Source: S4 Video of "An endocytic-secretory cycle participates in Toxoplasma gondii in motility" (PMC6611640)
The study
The authors use live and fixed imaging of extracellular parasites to ask how membrane behaves at the cell surface and whether this is related to secretion, endocytosis and gliding motility.

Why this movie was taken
It combines a bead translocation assay with a lipid uptake assay. Extracellular parasites (strain not stated for this movie; probably wild-type RH) sit on a poly-L-lysine-coated dish with 40 nm fluorescent latex beads and Top-Fluor lysophosphatidic acid (Tf-LPA, a fluorescent phospholipid). In this assay beads are bound in the cold and parasites are then warmed. Left panel: time-lapse of the beads in greyscale, clock in min:s, 00:00 to 01:18, about 1 frame per second. Right panel: apparently a still of the same field stamped 05:00, LPA green, beads red, with arrows and the authors' labels 'Capped' (beads gathered at the basal pole) and 'Bounded' (beads around the plasma membrane). Scale bar length not stated.

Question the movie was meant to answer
How does bead distribution on each parasite change, if at all, over time, and how does it compare with the lipid signal in the same parasite?

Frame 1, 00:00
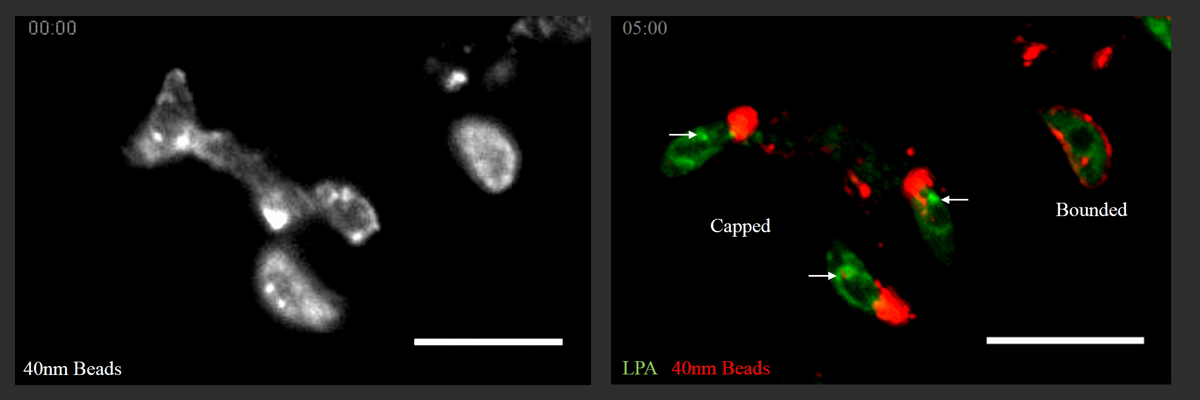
These are Toxoplasma tachyzoites outside a host cell, crescent-shaped and strongly polarised. The apical end carries the secretory organelles used for invasion, and the basal end trails during gliding. In the standard model, an actomyosin motor between the plasma membrane and the inner membrane complex drives surface adhesins rearward; a parasite anchored to a substrate moves forward as a result. Rearward flow of the membrane itself, fed by secretion and balanced by uptake, is another way to carry surface cargo. The 40 nm beads report where bound surface material goes, while Tf-LPA reports where lipid is taken up and accumulates.

At the start, the beads still coat most of each parasite, as expected if cold binding labelled the surface before transport began. The isolated parasite is covered almost evenly, and the lowest one is covered along its length with two bright foci away from the end that carries its cap in the 05:00 still. Another shows a beaded rim. The intense patch in the connected group could be an early cap or simply clumped beads, and the strand there could be an overlying parasite or shed material. By the 05:00 still, three parasites are labelled capped, with lipid remaining in their bodies, and one still has peripheral beads, so capping is not universal.

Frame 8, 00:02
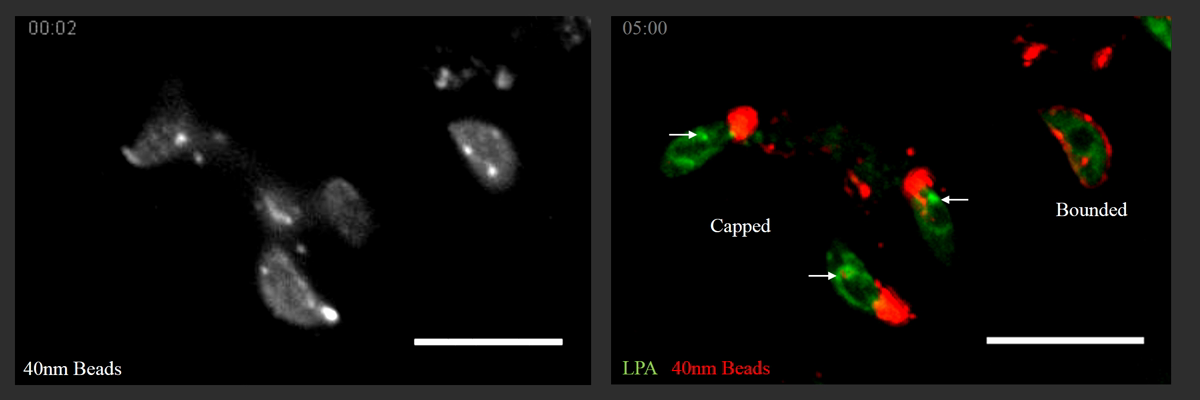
The lowest parasite now has its beads concentrated at one pole, the first sign of capping here. That end was broadly brighter a second earlier and now carries a compact, intense focus, where the 05:00 still shows its cap. This fits surface cargo being carried toward the basal pole, but the body is still labelled, so clearance is incomplete. The beads cannot say whether motor-driven adhesins or flowing membrane carries them.

The speed of the change needs caution. In the last second every parasite dimmed and changed texture together, and the isolated one, later labelled bounded, gained two foci without polarising. A shift in focal plane probably explains much of this, and could have exposed beads already at the lowest parasite's pole. The neighbouring parasite's lost rim is therefore not evidence of clearance. The intense patch in the connected group has faded into a streak, so its reading as an early cap remains unsupported.

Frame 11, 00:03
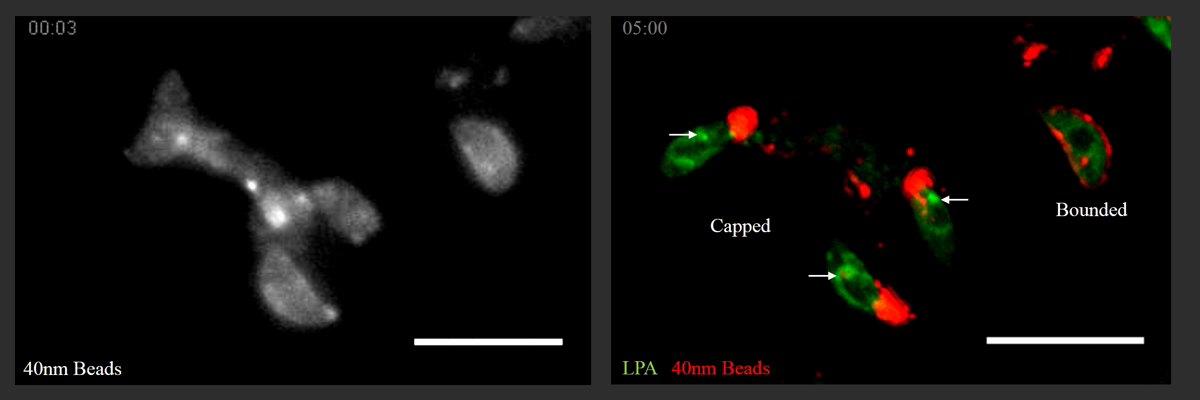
Bead transport from one end of a parasite to the other cannot be shown over this second; the whole field has lost focus and the bead-bound surfaces are being seen from another depth. In the lowest parasite, the intense focus at the future cap pole shrinks to a weak tip while the body stays labelled, and the isolated parasite loses both foci and looks evenly coated again. Because a parasite that is not capping changes in step, the fading at the pole is not evidence that those beads dispersed. Some label does remain there, so early accumulation is still possible.

The strand in the connected group is bright again, so it persisted while out of view. Its bright patch lies roughly where the 05:00 still has a bead cluster outside the labelled caps, which favours beads on shed membrane or debris, though an overlying parasite remains possible. The upper parasite keeps a focus on the flank that meets the strand, but its body is still beaded.

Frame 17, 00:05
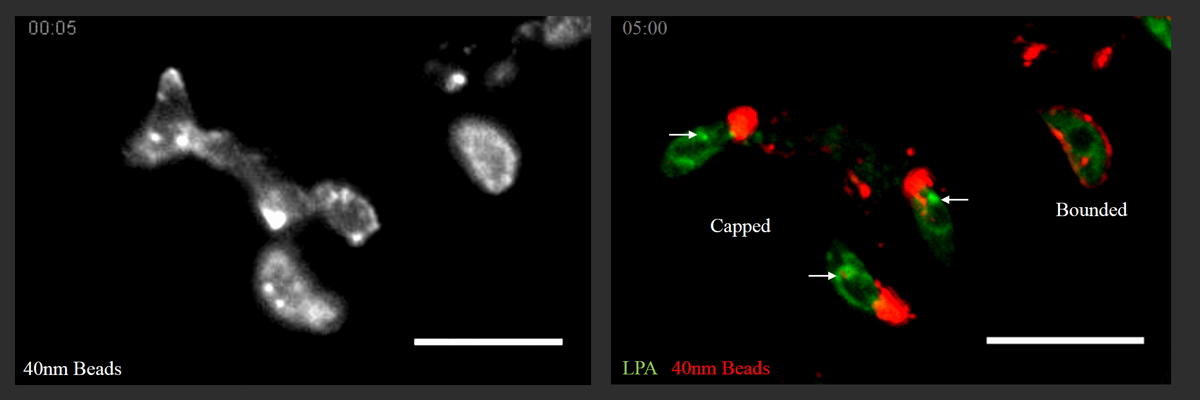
The upper parasite gives the first hint of beads gathering at a pole: the tip of its narrow end, no brighter than the rest of its coat at 00:00, is clearly brighter at 00:05. The whole field blurred at 00:04 and then returned to much the same depth as at the start, and the isolated parasite is unchanged in brightness, so this is not simply focus. Local delivery of surface-bound beads would fit, although a tilt of that end could contribute.

Elsewhere there is no net rearward transport. The lowest parasite again has two foci away from its future cap and a broad brighter area at the cap pole, much as at 00:00, so its beads have not visibly redistributed between these similar views. The compact tip focus seen in between must lie at another depth. The neighbour has its beaded rim back, with foci near both ends, so its surface was never cleared. The isolated parasite shows a rim brighter than its centre, as expected if most beads remain on the surface. The intense patch between the cells persists and still marks no identifiable parasite pole.

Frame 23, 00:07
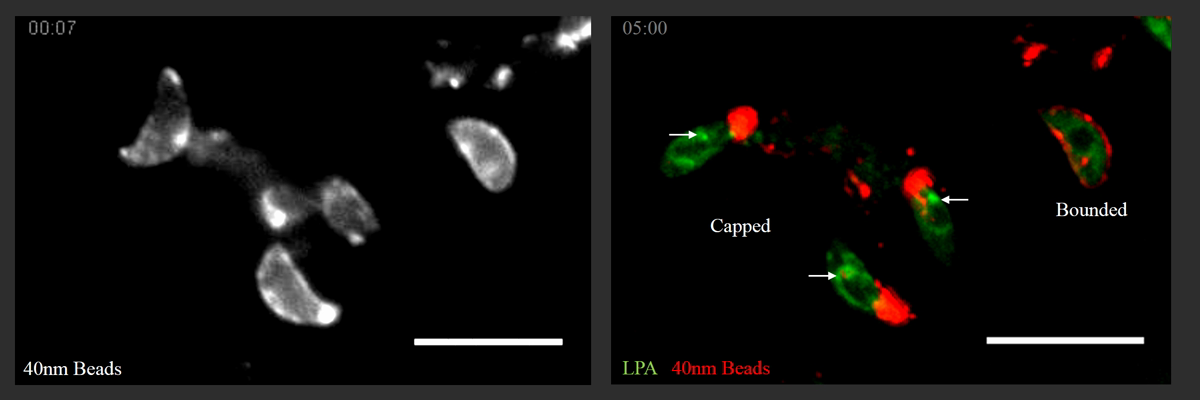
The lowest parasite has beads gathered at its future cap pole, although rearward transport over this interval is not established. A compact, intense focus is there again at 00:07, as at 00:02, while the whole field has sharpened into outlined bodies. Its return at the same pole suggests a real cluster visible at only some depths; whether it is growing remains unknown. The lateral foci dropped from view within a second, which fits a depth change better than delivery to the pole.

Its rim remains beaded along the body, so clearance is at most partial. The upper parasite also keeps the brighter tip on its narrow end through this change of depth, so beads are probably concentrated there too, while its other end and body stay coated. The isolated parasite is rimmed, without a dominant pole, consistent with its later bounded label. The neighbour keeps a focus at the end opposite its 05:00 cap, so those beads have not yet moved to where its cap is later seen.

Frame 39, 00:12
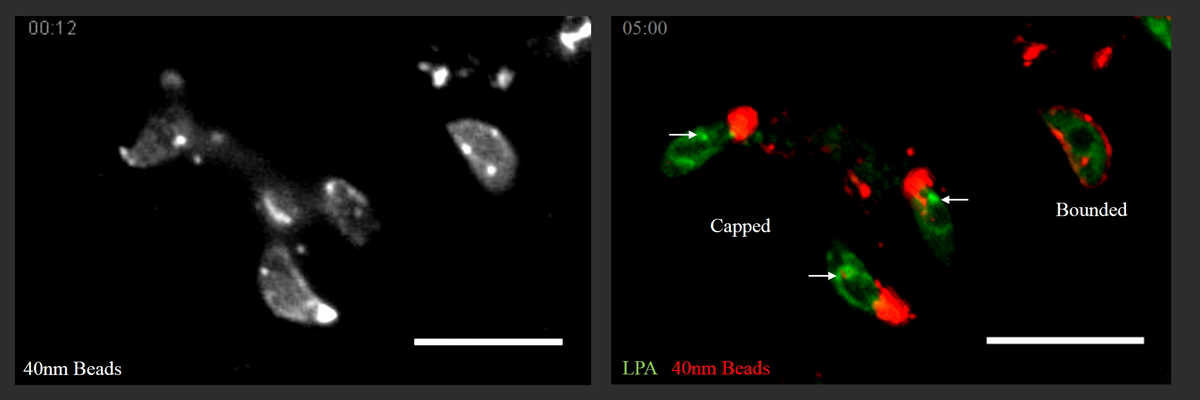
The lowest parasite now holds a stable bead cluster at its future cap pole, and it has probably grown. The cluster stays intense throughout these five seconds while the rest of the coat changes appearance. At 00:12 the parasite is seen at nearly the same depth as at 00:02, and its cluster is larger now while its front carries a smaller share of the label. That fits slow rearward transport, although the body remains beaded and no individual beads are seen travelling.

The neighbour loses its focus at the end opposite its 05:00 cap, while one brightens at the cap end from about 00:11. The distal loss may be depth alone, since that focus was also hidden at 00:02, but the cap-end focus was absent at that depth before, so beads are probably starting to gather there. The upper parasite keeps its brighter narrow tip as a rounded knob. The isolated parasite regains discrete foci, much as at 00:02; they sit apart with no favoured pole, so it still shows no capping.

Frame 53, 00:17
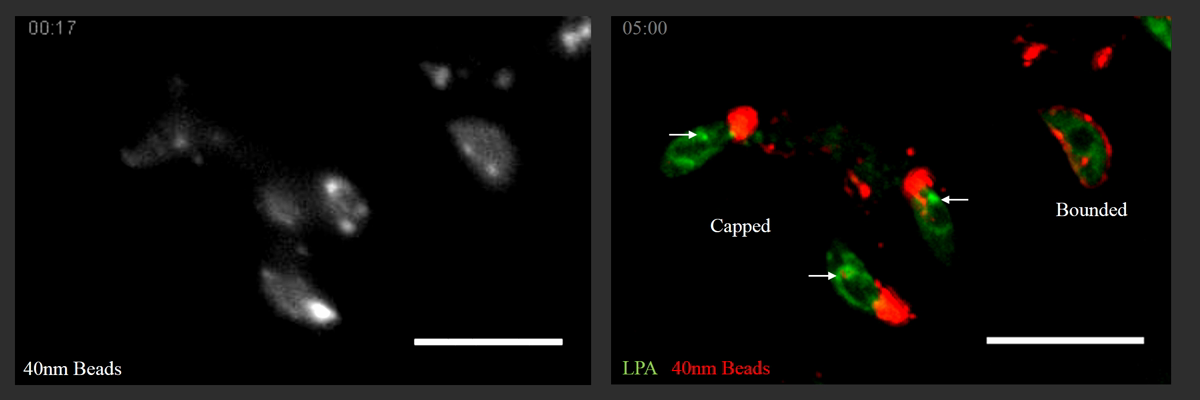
Rearward clearance is now under way in two parasites while the isolated one shows none. In the lowest, the cap spreads forward and the front half loses label. This continues through 00:13 to 00:16, when the depth hardly changes: the cap grows by about 15 per cent as the front dims by about the same fraction. Surface cargo is therefore being carried into the cap from the body ahead of it. Softer focus at 00:17 exaggerates the contrast but does not create it.

The neighbour brightens from about 00:15 while most others fade. Its beads concentrate into an intense focus at the cap end and two foci toward the other end, one on each flank. Between 00:16 and 00:17 the flank foci shift toward the cap end, whose own focus stays in place. A tilt or roll of the whole parasite would be expected to move all three, so this favours a band of beads being drawn rearward over the surface. Membrane flow or motor-linked adhesins could do it. The isolated parasite's foci fade into an even coat, still without a favoured pole.

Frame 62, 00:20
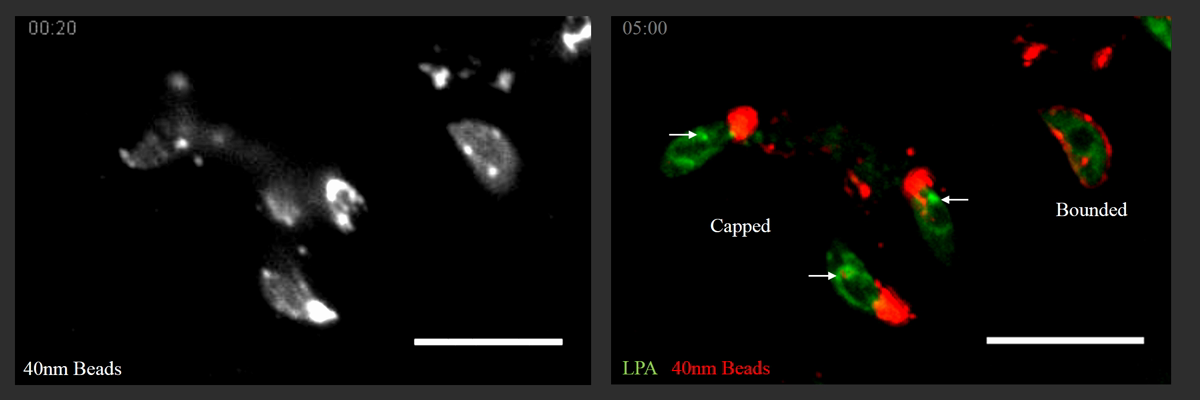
The neighbour in the connected group has swept its beads into a cap. Its two flank foci, already moving at 00:17, lie closer still to the cap pole at 00:19 and 00:20, while the focus at that pole has not shifted. From 00:16 the faster flank travels roughly a quarter of a body length in about four seconds. The result is a horseshoe, densest at the future cap pole and open toward a front that now shows no beads. Movement toward a fixed pole is hard to explain by depth or tilt, so this is rearward transport of surface cargo. The 05:00 still shows the lipid-labelled body extending into the bare half.

The lowest parasite has changed too. Compared with the similarly focused view at 00:12, its cap is about 40 per cent larger and its front has lost nearly half its label, though the rest of the body is still beaded. The isolated parasite, at the same depth, keeps a full coat with scattered foci, so transport differs between parasites in one field. The upper parasite keeps beads at its front tip, on its strand-side flank and at its narrow pole.

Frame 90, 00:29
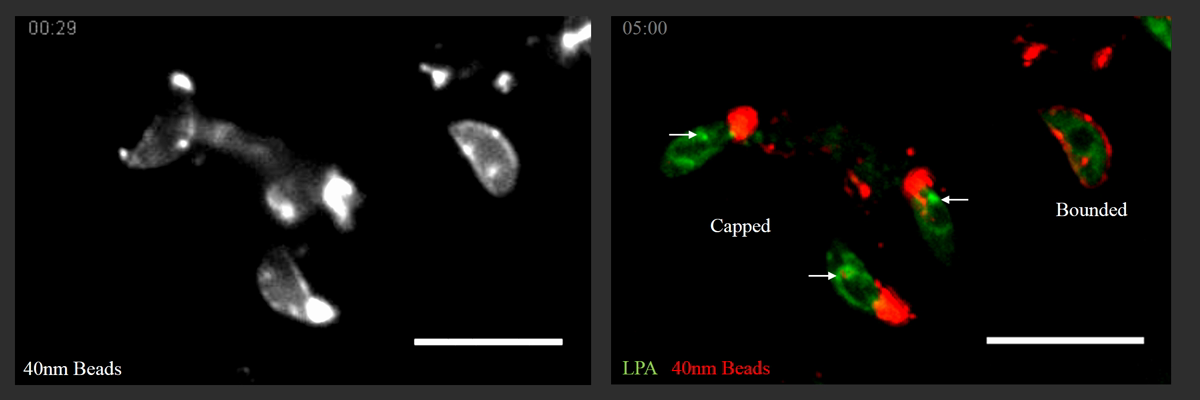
The upper parasite builds a dense bead cap on its narrow basal projection. Between 00:20 and 00:25 the bead mass there grows several-fold relative to the isolated parasite. From 00:22 a small lobe appears on the flank of the projection, climbs toward its tip and fuses with the mass by 00:25. That is cargo arriving at the pole, not just a depth change. Its body ahead still carries beads, with separate foci at the front tip and on the flank beside the strand, so clearance is incomplete.

The neighbour's cap thickens until about 00:23 and then changes little. The later filling of its gap accompanies a slow general brightening, so depth probably explains that part. Its front half stays bare. The isolated parasite offers a useful contrast: its foci hold their positions, so those surface beads are not being carried anywhere, and by 00:29 its rim is clearer. The lowest parasite keeps its cap at a steady size and its side focus stays put before fading with the depth change. Transport thus pauses in two parasites while it continues in a third.

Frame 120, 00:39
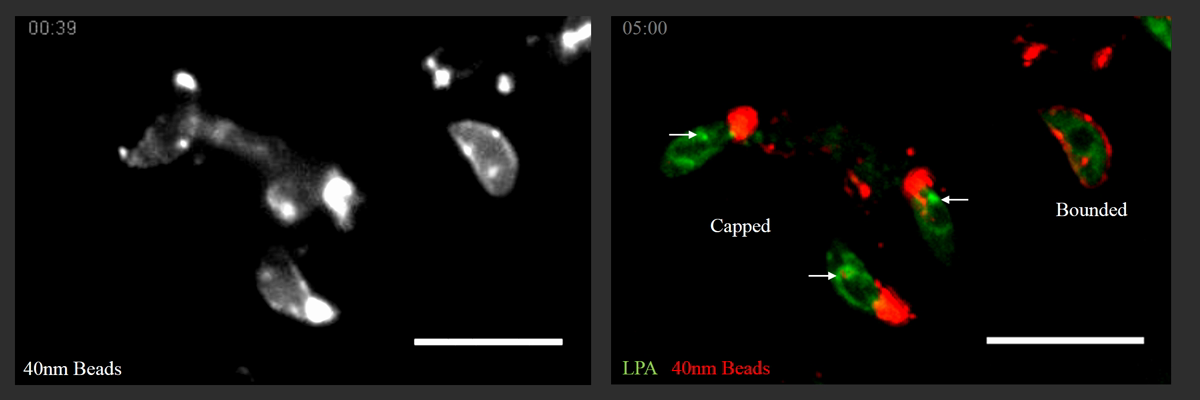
The bead caps persist, with little further rearward transport over these ten seconds. In the connected group, the neighbour's cap reopens into a horseshoe by 00:31, then its gap gradually fills again by 00:39. Beads already packed at one pole would not disperse and regather like this, so changing depth probably explains most of the filling. Its front half stays free of a visible bead coat at both depths, so the polarisation itself is real.

The lowest parasite also keeps its cap, while its side focus reappears in its old place by 00:31 and fades again with the depth change, which suggests those beads are almost stationary. The isolated parasite likewise keeps separate foci that hold their positions, fitting its later bounded label. The upper parasite holds the dense bead mass on its basal projection, and any further growth there is slow. Its body looks patchy and beads remain at its front tip and beside the strand, none of them moving. A capped pole and an uncleared front can therefore coexist, so transport seems to come in bursts separated by pauses.

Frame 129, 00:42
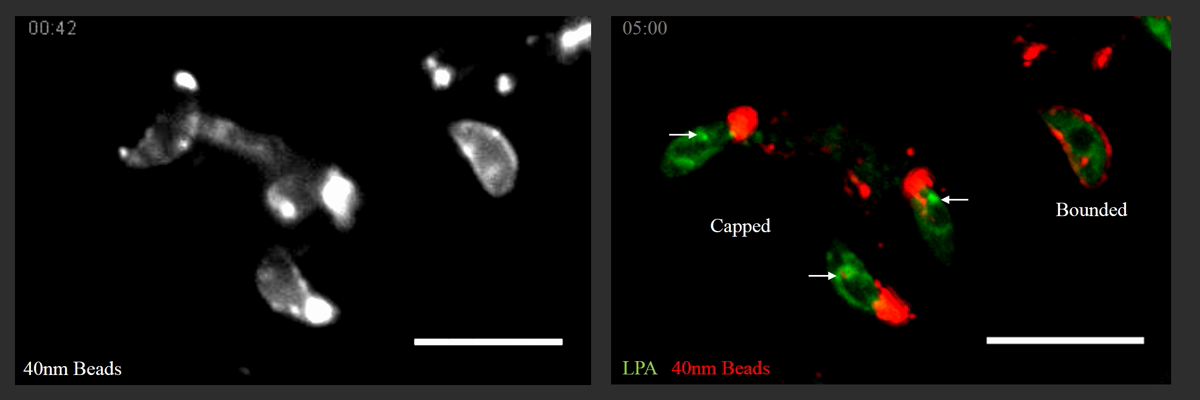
The parasites show no net bead transport over these three seconds, so the caps are being held rather than visibly built. In the lowest parasite, a small bead cluster beside the cap becomes more distinct, while the focus farther up its body fades. The small cluster was already faintly present at 00:39 and stays in place without merging with the cap, and no beads cross the body between the two sites. A change in depth therefore explains this better than delivery. Its flank is still beaded, so clearance remains partial.

The upper parasite's focus near its eventual cap disappears at 00:41 and returns, dimmer, in the same place a second later, so those beads were neither carried away nor internalised. The neighbour keeps its dense cap and shows no visible coat over its front half. The isolated parasite still has a continuous rim with no favoured pole. Differences in transport between parasites probably arose earlier or develop too slowly to resolve here; the beads alone cannot say whether the force or the anchorage differs.

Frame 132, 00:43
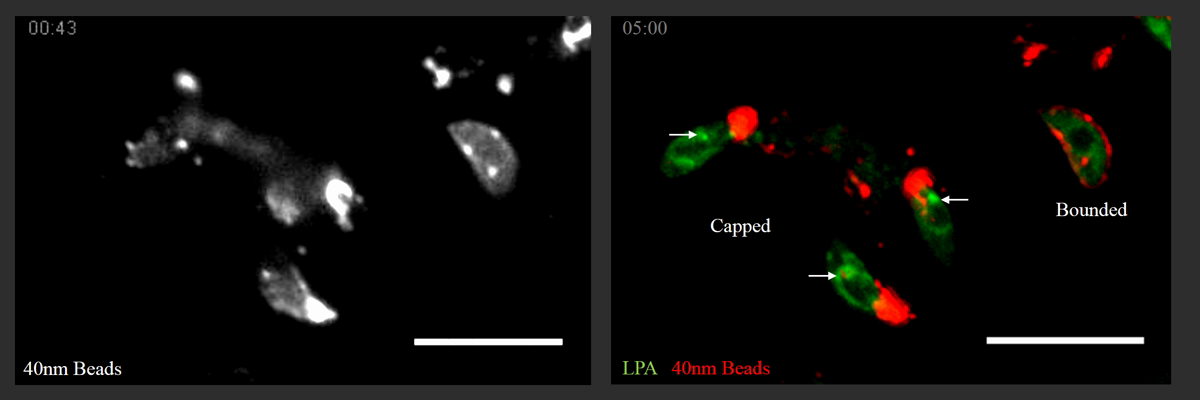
The upper parasite's front beads have just begun to move: the patch that sat on its front tip is now displaced along one edge, about a tenth of the way toward the basal pole. Its flank focus beside the strand and the dense bead mass at its pole have not shifted, so the whole cell has not slid. One second is too short to call this transport, but a depth change alone would not move one focus and leave the others.

The other parasites show no net transport; another depth of the same capped and coated surfaces is in view. The neighbour's filled cap reopens into a horseshoe around a bead-poor centre, with a short tail along one flank toward its front half. This return of the pattern suggests that its beads form a shell over the basal surface rather than a solid internal mass, though the beads alone cannot exclude some uptake. The tail suggests that rearward clearance is incomplete. The lowest parasite keeps its cap, while the focus farther up its body returns in its old place and the small cluster beside the cap fades, so those side beads are held nearly still. The isolated parasite again shows separate foci with no favoured pole.

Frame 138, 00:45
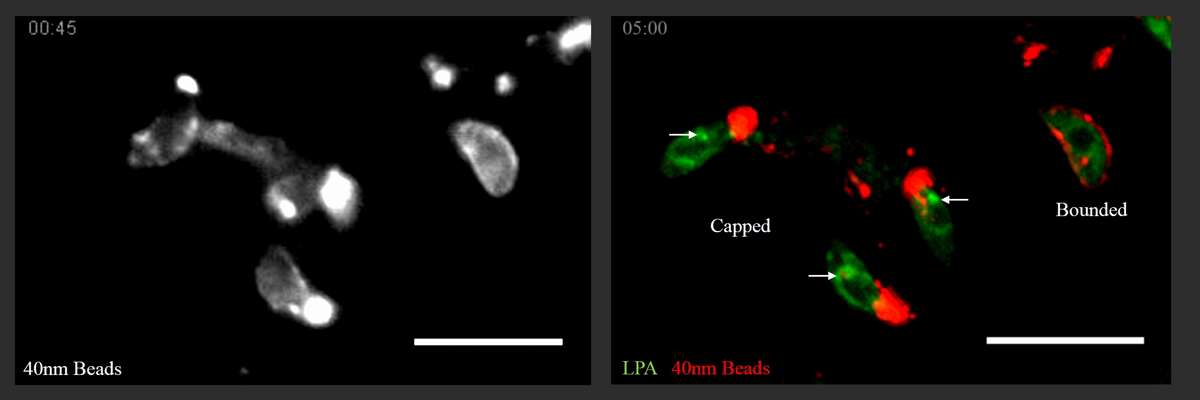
The upper parasite is now carrying a patch of beads rearward from its front tip. The patch has moved a little farther along the same edge each second since 00:42, about a quarter of the way to the basal pole by 00:45, and it stays compact through two changes of depth. The bead mass at the pole barely moves. A surface flow of membrane or motor-linked adhesins would give this stepwise path, although a roll of the body could contribute.

The other parasites show no net transport, and the view has probably returned to the depth seen around 00:42. In the lowest parasite, the focus farther up the body fades as the small cluster beside the cap reappears in its old place. This repeated exchange, with no beads crossing between the two sites, suggests two nearly stationary groups at different heights. The neighbour's horseshoe fills by 00:44, too abruptly for likely delivery, and its front half still lacks a visible coat. The isolated parasite exchanges its foci for a continuous rim, still unpolarised. The connecting strand sharpens in step with these outlines, so it probably lies at a similar height, but its identity remains unresolved.

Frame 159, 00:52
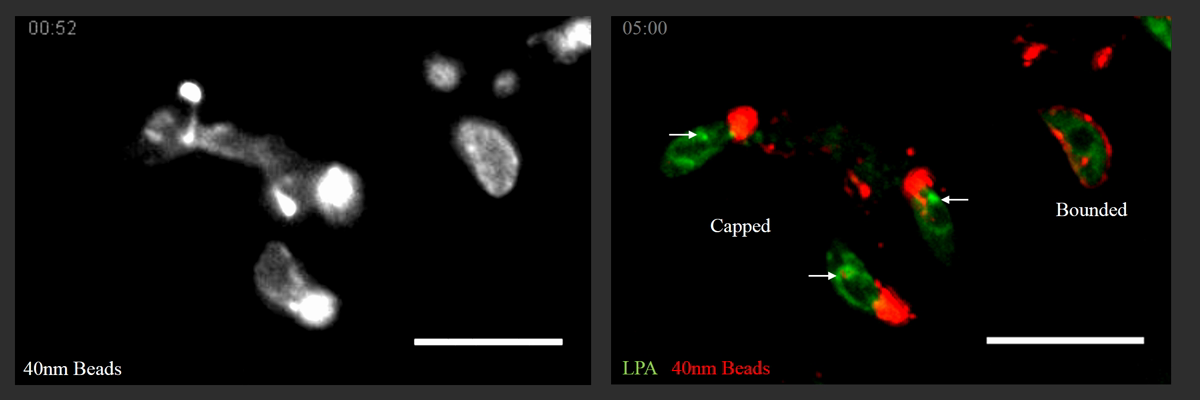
The upper parasite keeps moving its front beads rearward until about 00:48, then the movement stalls. The patch that left the front tip at 00:42 has by then covered nearly half the distance to the basal pole, roughly steadily and along one edge. From 00:49 to 00:51 it stays still, about midway, before it becomes less distinct. The front tip's coat thins behind it, as expected if surface cargo is cleared from front to rear. The dense cap is now seen on a fine neck, confirming that it belongs to this parasite, and it has edged slightly inward. An arc of beads on the flank meeting the strand condenses into a compact focus.

Much of this happened while the rest of the field stayed sharp, so depth is a poor explanation. Rearward flow of membrane or adhesins with their beads would fit, but the visible body outline also shortens and rounds, so pivoting or rolling on its attachment may contribute.

The neighbour and lowest parasite keep their caps; both look broader at 00:52, but nearby debris blurs too, so this is not growth. The isolated parasite stays coated and unpolarised.

